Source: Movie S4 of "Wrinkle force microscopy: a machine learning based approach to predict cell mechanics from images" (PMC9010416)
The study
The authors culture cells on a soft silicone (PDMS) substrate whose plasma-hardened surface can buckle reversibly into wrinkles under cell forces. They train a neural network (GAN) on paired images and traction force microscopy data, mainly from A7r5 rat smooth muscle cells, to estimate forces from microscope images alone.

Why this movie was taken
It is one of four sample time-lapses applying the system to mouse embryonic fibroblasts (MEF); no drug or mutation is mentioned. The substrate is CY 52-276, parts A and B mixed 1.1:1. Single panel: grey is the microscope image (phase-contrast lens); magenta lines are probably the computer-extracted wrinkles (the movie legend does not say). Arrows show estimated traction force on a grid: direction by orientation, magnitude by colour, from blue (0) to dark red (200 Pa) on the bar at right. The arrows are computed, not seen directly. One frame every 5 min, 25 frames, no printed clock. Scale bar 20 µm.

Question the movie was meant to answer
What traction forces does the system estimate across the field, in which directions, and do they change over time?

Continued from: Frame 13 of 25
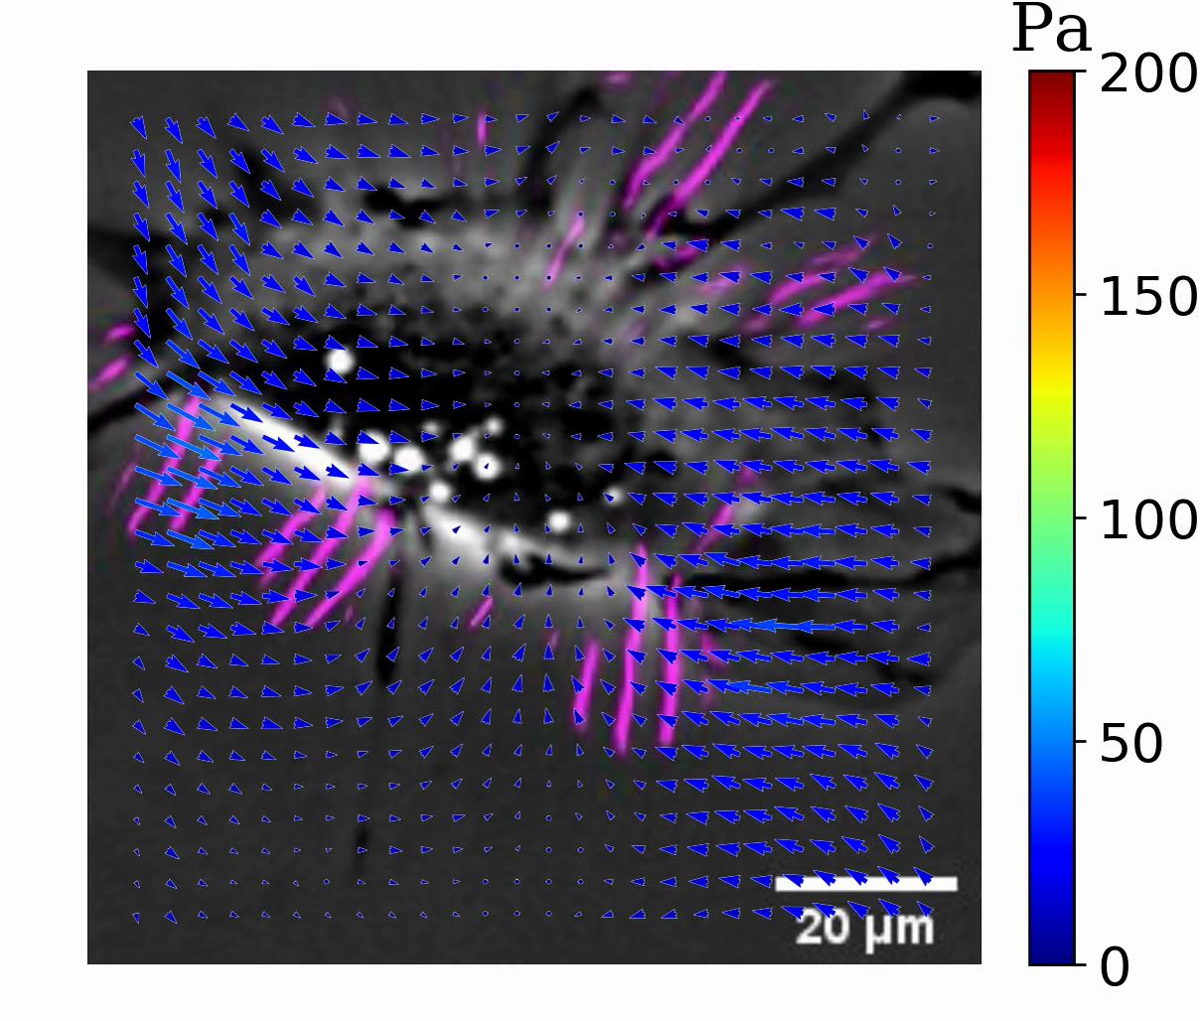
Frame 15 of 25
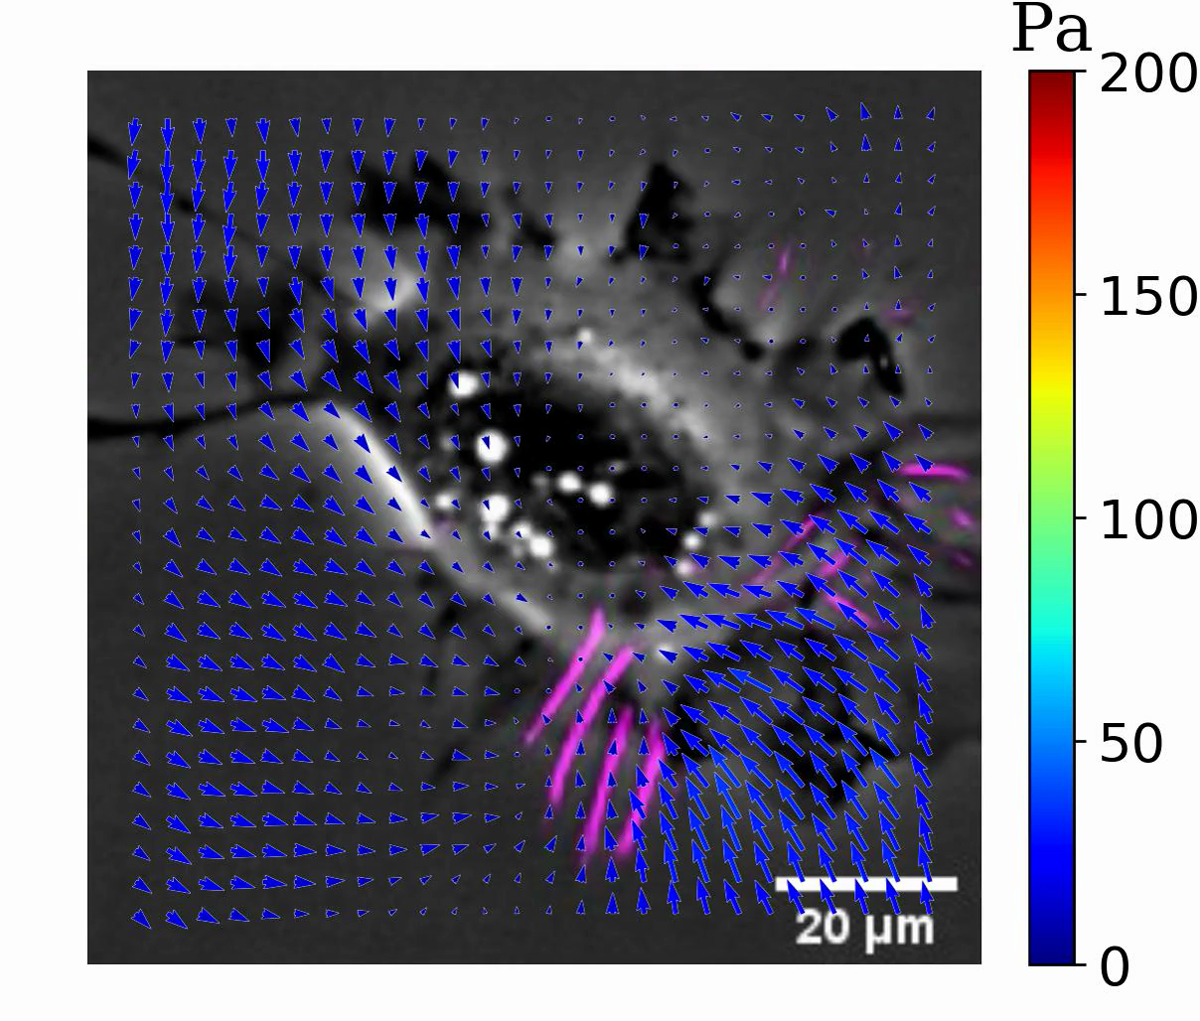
The fibroblast lets go at the upper front and behind while it pulls hardest on its lower front, so the body swings forward and turns toward that grip. Traction there first peaks at about 60 Pa, with strong wrinkles beside the lower front arms and a row above the body. Five minutes later the upper row is gone and the wrinkles beside the front arms have largely flattened. Meanwhile the upper arm retracts with a swollen tip, and the upper margin breaks into short stubs, as expected when adhesions fail under tension.

The rear edge advances about 4 µm and then about 10 µm, carrying the granules with it, and swings round by roughly 25°. It leaves a thread tethering the rear corner, probably a retraction fibre. Actomyosin tension stored against the front probably drives this faster second step.

The broad sheet already spread at the lower front then darkens and breaks into lobes: part of its lower margin pushes out several micrometres while its outer end draws in from the field edge, perhaps as it ruffles or loses grip. Wrinkles fan out beneath the body beside it, and traction there falls to about 30–40 Pa, still directed toward the body. Rear traction drops to roughly 20–25 Pa, fitting a weakened rear grip.

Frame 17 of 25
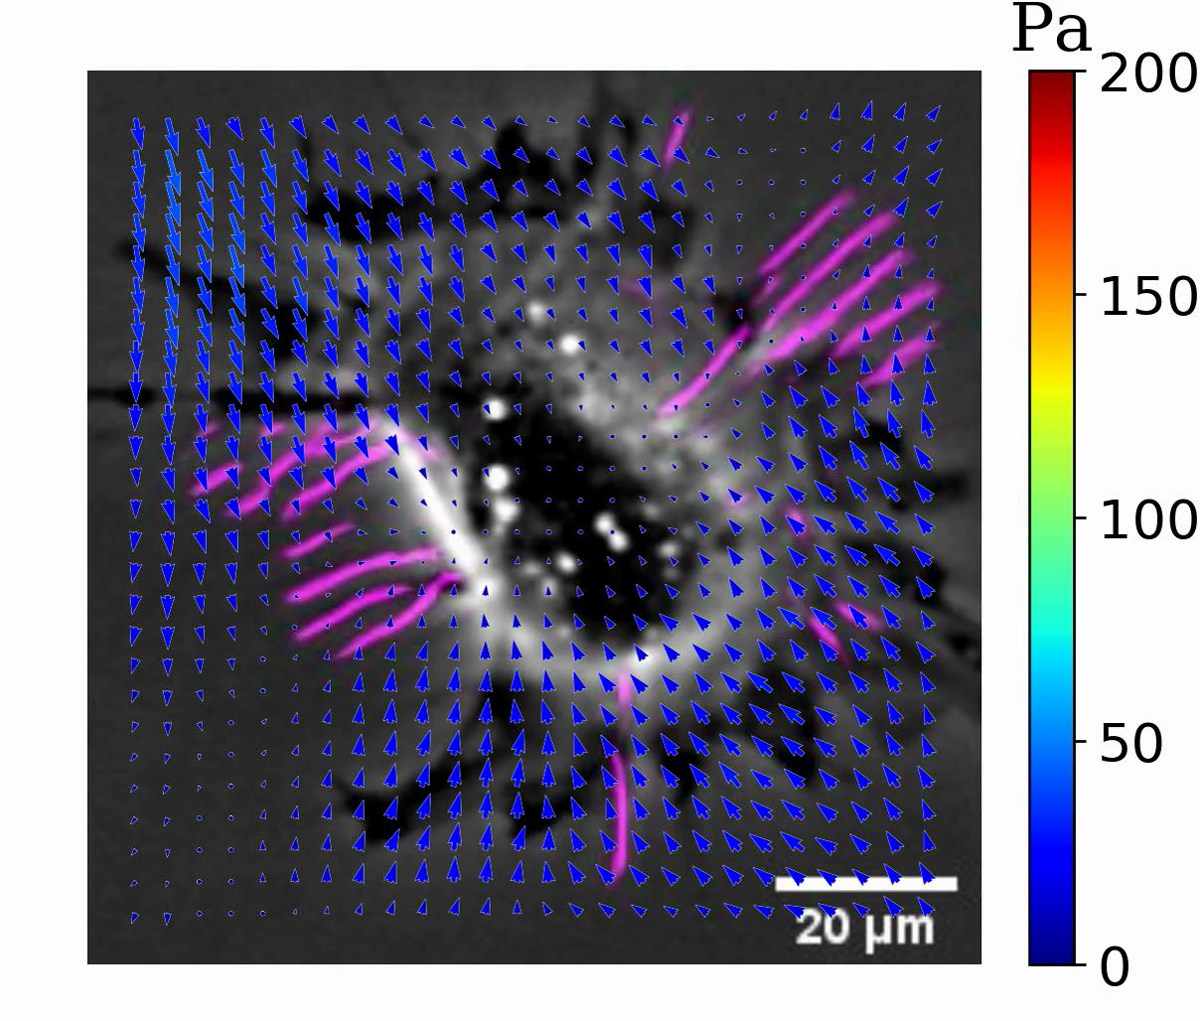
The fibroblast abandons its single lower-front pull and spreads thin sheets on several sides, while its body goes on turning more slowly. Within five minutes a fan of membrane extends roughly 20 µm below the body, and the upper margin widens again. Actin polymerization probably drives both, while the dark, lobed margins that follow suggest ruffling or uneven retraction.

The cell loads its grips during this spreading: wrinkles appear at the rear corner and around the upper and forward edges, and estimated traction peaks near 50 Pa. Five minutes later most of the upper and forward folds have flattened, but the upper-front set persists and a second set forms midway down the rear edge. This edge has moved inward about 5 µm and steepened, with a straight tether at its corner, so the rear still bears tension.

Traction falls to about 20–40 Pa and converges from most sides, fitting a more radial contraction. The strongest arrows again lie largely beyond the body, near the upper rear, and remain uncertain.

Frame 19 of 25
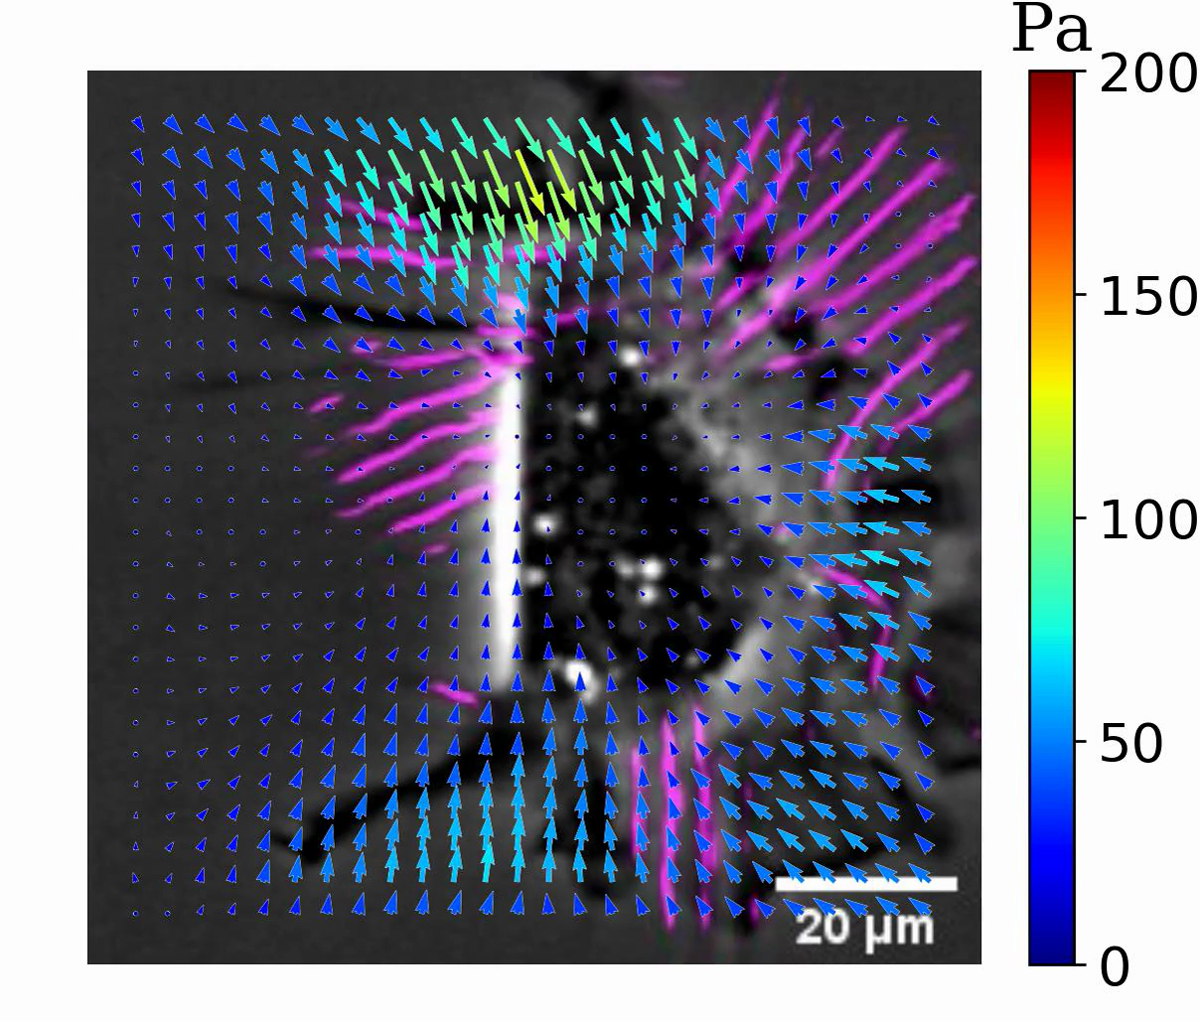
The fibroblast frees its upper rear corner and develops its strongest estimated pull so far, now mainly along its back edge. That corner advances about 5 µm, then about 9 µm in the next five minutes, leaving threads behind, while the lower end shifts little sideways. The rear margin therefore pivots upright, straightens and doubles in length to about 40 µm, as expected for a taut cortex or actin bundle stretched between two anchors.

The lower fan draws back within five minutes into separate arms, including a long rear process, probably where adhesions still hold.

The two rear wrinkle sets merge into one row perpendicular to this edge, fitting compression along it. New folds lie across the pull at its upper end, and the upper-front fan enlarges. Estimated traction peaks at about 60–70 Pa, then at 110–120 Pa at the upper margin, opposed by about 60 Pa from below, with a similar inward pull at the front. The peak's move from bare substrate to the cell margin makes the surge more credible, though its magnitude remains uncertain.

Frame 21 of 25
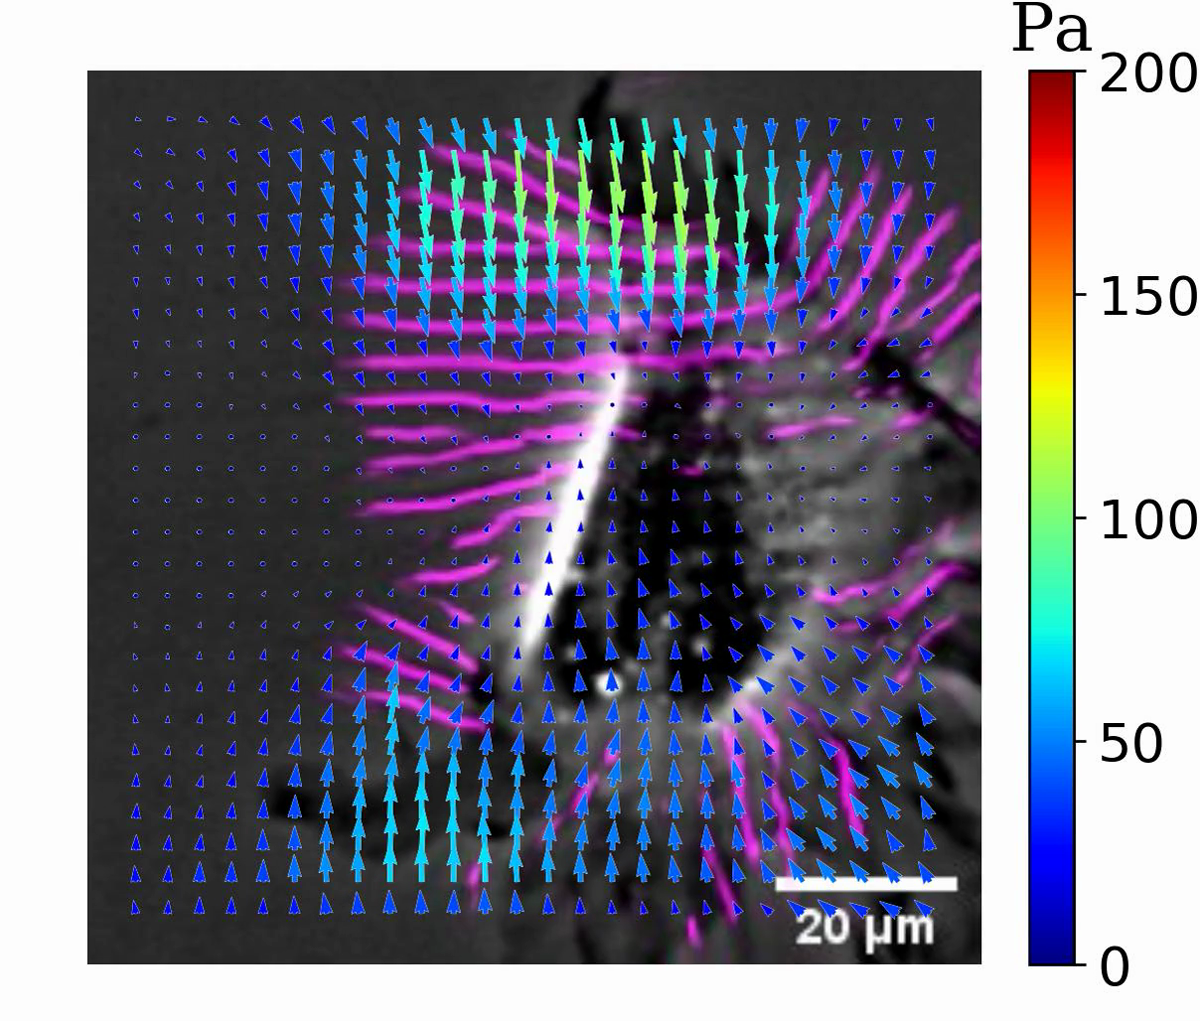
The fibroblast now contracts mainly along its straight back edge, squeezing the silicone between grips above and below. The rear wrinkles grow within five minutes into a nearly continuous stack, reaching past the upper end of the body and across its tip; a separate oblique set forms at the lower rear corner. Folds lying across the edge show compression along it, probably from actomyosin bundles under tension.

Estimated traction at the upper margin dips to about 80–90 Pa, then returns to roughly 100–110 Pa, opposed by about 60–70 Pa from below. Because wrinkles spread during the dip, it is not clear evidence of relaxation. The inward pull at the forward edge fades, leaving a two-ended pattern.

The upper rear corner advances about 7 µm, then 5 µm more, while the lower end lags. The edge therefore tilts past upright, and the upper body narrows. The lower rear process widens into a sheet, then becomes blunter, perhaps remodelling its grip.

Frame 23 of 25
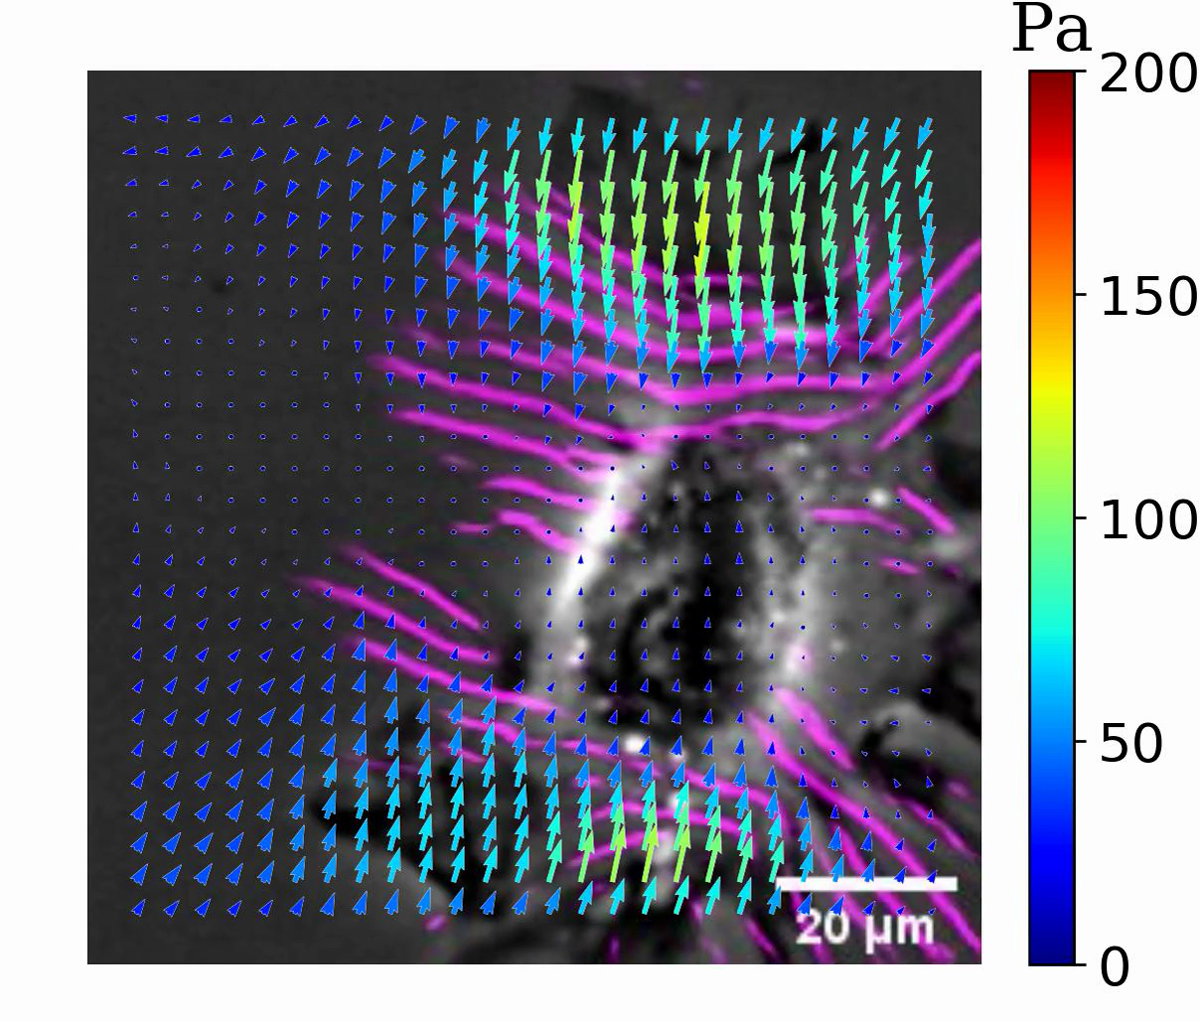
The fibroblast now contracts between two nearly matched end grips, shortens, and regrows a sheet at its upper end. The upper end of the body draws down roughly 10 µm within five minutes while the lower end advances only about 4 µm, so its centre shifts 6–8 µm toward the lower anchor. Tension on the lower grip as the upper body slips probably explains this. The sheet above narrows at first; in the next five minutes it spreads again into a broad, two-lobed sheet about 30 µm wide, probably by actin polymerization.

Broad arcs of wrinkles appear beneath the body, across its long axis, as expected where the silicone is squeezed between body and anchor. The estimated lower pull moves from the rear corner to under the body, rising from about 70 Pa to roughly 140 Pa, the highest so far, then eases to about 110 Pa. Upper traction climbs to about 120 Pa. The lower peak borders the analysed field, so its size is uncertain.

The upper folds join the forward fan into continuous ridges, while long oblique folds extend below the front. Along the rear edge, wrinkles disappear midway and the bright margin shortens from nearly 40 to about 22 µm within five minutes, softens and bows outward. Tension has probably shifted from a taut rear bundle to a wider actomyosin network, with the body flattening slightly.

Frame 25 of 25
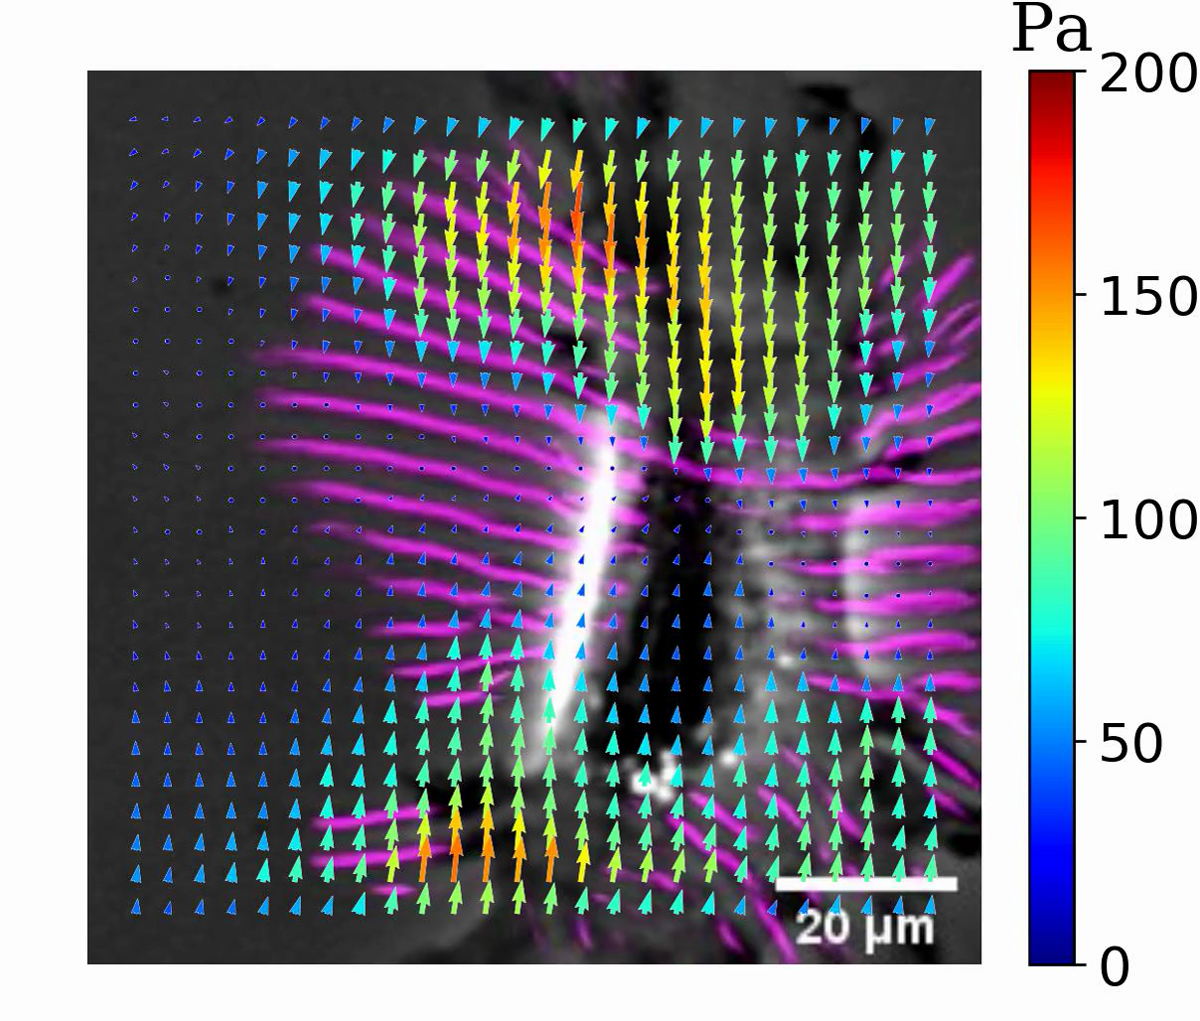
The fibroblast ends the movie under its strongest estimated tension, drawn taut between its upper and lower grips. The lower rear process draws in first, a wrinkle set forms beyond the front margin, and the lower traction peak returns to the rear corner at about 110 Pa. Within the next five minutes the rear margin snaps from about 20 µm into a straight, thick edge about 40 µm long, the body narrows, and traction reaches about 160 Pa above and 155 Pa below. The rear bundle or cortex has therefore tightened again, so the shift to a wider network I suggested did not last. The front margin also straightens, into a bright edge nearly 20 µm long, so both flanks of the cell now look stretched.

Parallel folds now flank both long sides, reaching nearly 40 µm behind the cell, as expected for lengthwise compression. The broad sheet over the upper end draws in to two narrow arms, and the ridges there split apart around a streaked process, probably carrying actin bundles to its anchor.

Over two hours, untreated, peak traction rose unevenly from about 15 Pa as its axis followed changing grips. Both final peaks lie beyond the body but beside the arms at its two ends, where anchors are expected. This makes their placement believable, though their size remains uncertain.

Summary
The fibroblast probably uses actomyosin tension, passed through adhesions, to pull the soft silicone inward, buckling its stiff skin into reversible wrinkles. It entered the field between 0 and 25 min, then stalled; its thin front gathered in and wrinkles formed an array beside it. By 40 min it had extended a new arm. It loaded a lower anchor, then lost it by 55 min, when the spread foot withdrew nearly 40 µm; by 60 min it was pulling between its rear process and front. From 65 to 80 min it swung forward, then spread sheets on several sides, probably by actin polymerization, while wrinkle sets came and went within five minutes. Between 60 and 100 min its rear edge pivoted by about 80°, as the upper rear corner freed itself (from 85 min) and the edge straightened to nearly 40 µm. The cell then contracted between upper and lower grips. At 105–115 min the upper end drew down, a new upper sheet spread and the rear edge softened, but by 120 min it was taut again, with folds flanking both sides.

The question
The movie answers partly. The estimated forces clearly change: local peaks run from about 15 Pa (frame 1) to 40–45 Pa (frames 7 and 13), about 120 Pa (frame 19) and 160 Pa (frame 25), with dips between, as low as about 25–30 Pa after the lower anchor was lost (frame 12). Arrows mostly converge on the cell, with an axis that shifts from rear–front (frame 13) to upper–lower (frames 19–25). Peak traction rises and falls with the extracted wrinkle area, and late wrinkles lie across the main axis. This shows consistency rather than independent proof, because the estimate is made from the same images. Absolute values are not tested: no independent force measurement is shown and training used mainly another cell type. Arrows over bare substrate, peaks near the field border and early cropping of the cell limit interpretation further.

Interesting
First, the rear edge straightens as the two-ended pull develops (frame 19), shortens and softens (frames 22–24) and re-forms by frame 25. It could be a contractile actomyosin cable or simply a thick, stretched margin. In other migrating cells, thick actomyosin bundles pull more strongly on the adhesions at their ends (PMC4714978). The association here is clear; the cause is uncertain. Live actin and myosin imaging with laser cutting would test it.

Second, the cell rebuilds tension along another axis within five minutes of losing its lower anchor (frames 12–13). Surviving adhesions may take up the load, or myosin may be newly activated. I am fairly sure of the sequence, not the mechanism. Paxillin imaging with acute ROCK or myosin inhibition could separate these.

Third, bright granules appear just after a particle at the front vanishes (frame 6), and several cluster at the body's lower end in frame 25. They could be vacuoles, lysosomes or swallowed debris carried by cytoplasmic flow. Uptake is a weak guess: the particle apparently moved as fast over bare substrate as near the cell, and a similar one lies off the cell's upper rear when the granules appear, so it may have drifted away. Fluorescent beads, lysosomal dye and confocal sections would test it.

